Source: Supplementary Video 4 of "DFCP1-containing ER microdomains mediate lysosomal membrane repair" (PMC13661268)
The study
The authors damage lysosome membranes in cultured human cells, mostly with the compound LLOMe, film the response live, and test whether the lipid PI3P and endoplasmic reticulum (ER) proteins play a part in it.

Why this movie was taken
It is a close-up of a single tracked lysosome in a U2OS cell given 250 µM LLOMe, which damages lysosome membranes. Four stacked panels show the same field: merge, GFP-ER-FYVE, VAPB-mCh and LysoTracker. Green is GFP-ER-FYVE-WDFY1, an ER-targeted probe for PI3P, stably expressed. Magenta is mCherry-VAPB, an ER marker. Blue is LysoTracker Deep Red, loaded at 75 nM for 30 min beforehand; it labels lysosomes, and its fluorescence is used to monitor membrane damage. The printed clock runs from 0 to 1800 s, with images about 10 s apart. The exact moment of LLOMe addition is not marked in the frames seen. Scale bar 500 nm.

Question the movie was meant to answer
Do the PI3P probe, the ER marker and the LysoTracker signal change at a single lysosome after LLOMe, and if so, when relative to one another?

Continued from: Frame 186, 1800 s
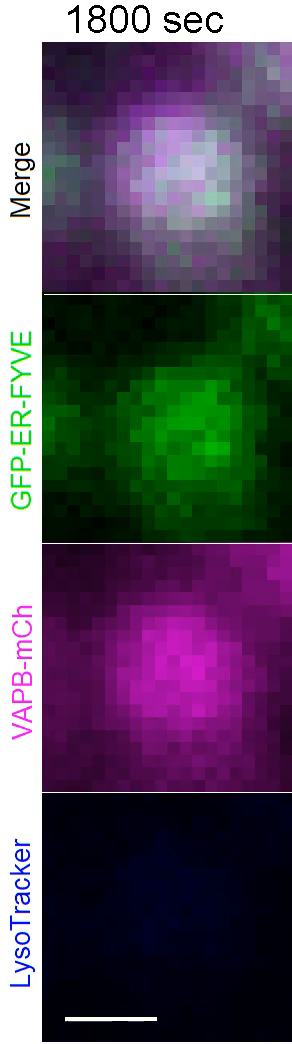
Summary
A lysosome stays acidic by pumping in protons behind an intact membrane. LLOMe breaches that membrane; in other work, cathepsin C does this by converting it into disruptive polymers or fibrils (PMC12871838). The ER can then wrap the damaged organelle, where VAPB binds partner proteins (PMC13328759), and PI3P may help hold ER in place.

At rest (0 to 120 s on the printed clock) this lysosome was acidic, with faint VAPB moving along with it and almost no PI3P probe. A title card after 120 s probably marks LLOMe addition, and nothing had changed at 130 s. LysoTracker then faded gradually, leaving saturation by about 510 s, dim by 770 s and near background by 1800 s; the dips at 360 to 370 s and 590 s were shared by VAPB and were probably focus. VAPB was about 70% above rest at 280 to 350 s and three times rest by 770 s, when it saturated. The FYVE probe rose in near proportion, to about three times rest by 770 to 860 s. It went on rising to the end, while VAPB fell from about 1260 s to roughly 60% of its saturated level. Acidity did not visibly return.

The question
Partly answered. All three signals change at the followed lysosome. VAPB and FYVE rise together from about 280 s, with no resolvable order between them. The late difference is clearer: after about 950 s the probe keeps gaining while VAPB is saturated, and after about 1260 s VAPB thins while the probe persists. The ER network in the same cell keeps nearly constant VAPB brightness, so mCherry bleaching does not explain this.

LysoTracker falls over the same period, but its fade has no sharp break at LLOMe, and lysosomes in this cell already fade before the drug at a similar slow rate. Bleaching or slow dye loss could therefore explain much of it, and the time of membrane damage is not fixed. By contrast, the lysosome in Supplementary Video 6 loses most of its dye within about 20 s around drug addition, and in other work loss came within a minute (PMC7224388). Identity is also uncertain: at 520 to 620 s three lysosomes cluster, and at 630 s the close-up may have passed to a neighbour, though its companions show the same trend. The ER-anchored probe can report PI3P only where ER is near, and one lysosome without an untreated control cannot establish cause.

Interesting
1. VAPB and FYVE fill the body of this lysosome, brightest at the centre, whereas in Supplementary Video 6 the same FYVE probe forms clear rings and crescents and fades between 660 and 690 s, when the PI3P-kinase inhibitor SAR405 is added. Limited resolution may blur a coat here, or some ER may lie inside the lumen, where GFP would also brighten as acid is lost. Confidence is low. Super-resolution or electron microscopy, a PI3P-binding-dead probe and a SAR405 wash-in on this lysosome type would test it.

2. The balance shifts from VAPB toward the PI3P probe, most clearly from about 1260 to 1800 s. PI3P-dependent contacts may mature or outlast VAPB-rich ones. Confidence is high for the ratio change and low for the cause. Swapping fluorophores and inhibiting VPS34, the main PI3P-producing kinase, at different times would test it.

3. At 950 s one neighbour keeps more LysoTracker with VAPB but little FYVE, while another has strong VAPB and FYVE with almost no dye. ER may gather on mildly damaged lysosomes, with PI3P following deeper damage. Confidence is low, because both are cut off by the field edge. Tracking many lysosomes with a galectin-3 damage reporter and a ratiometric lumenal pH sensor, alongside vehicle controls, would test it.

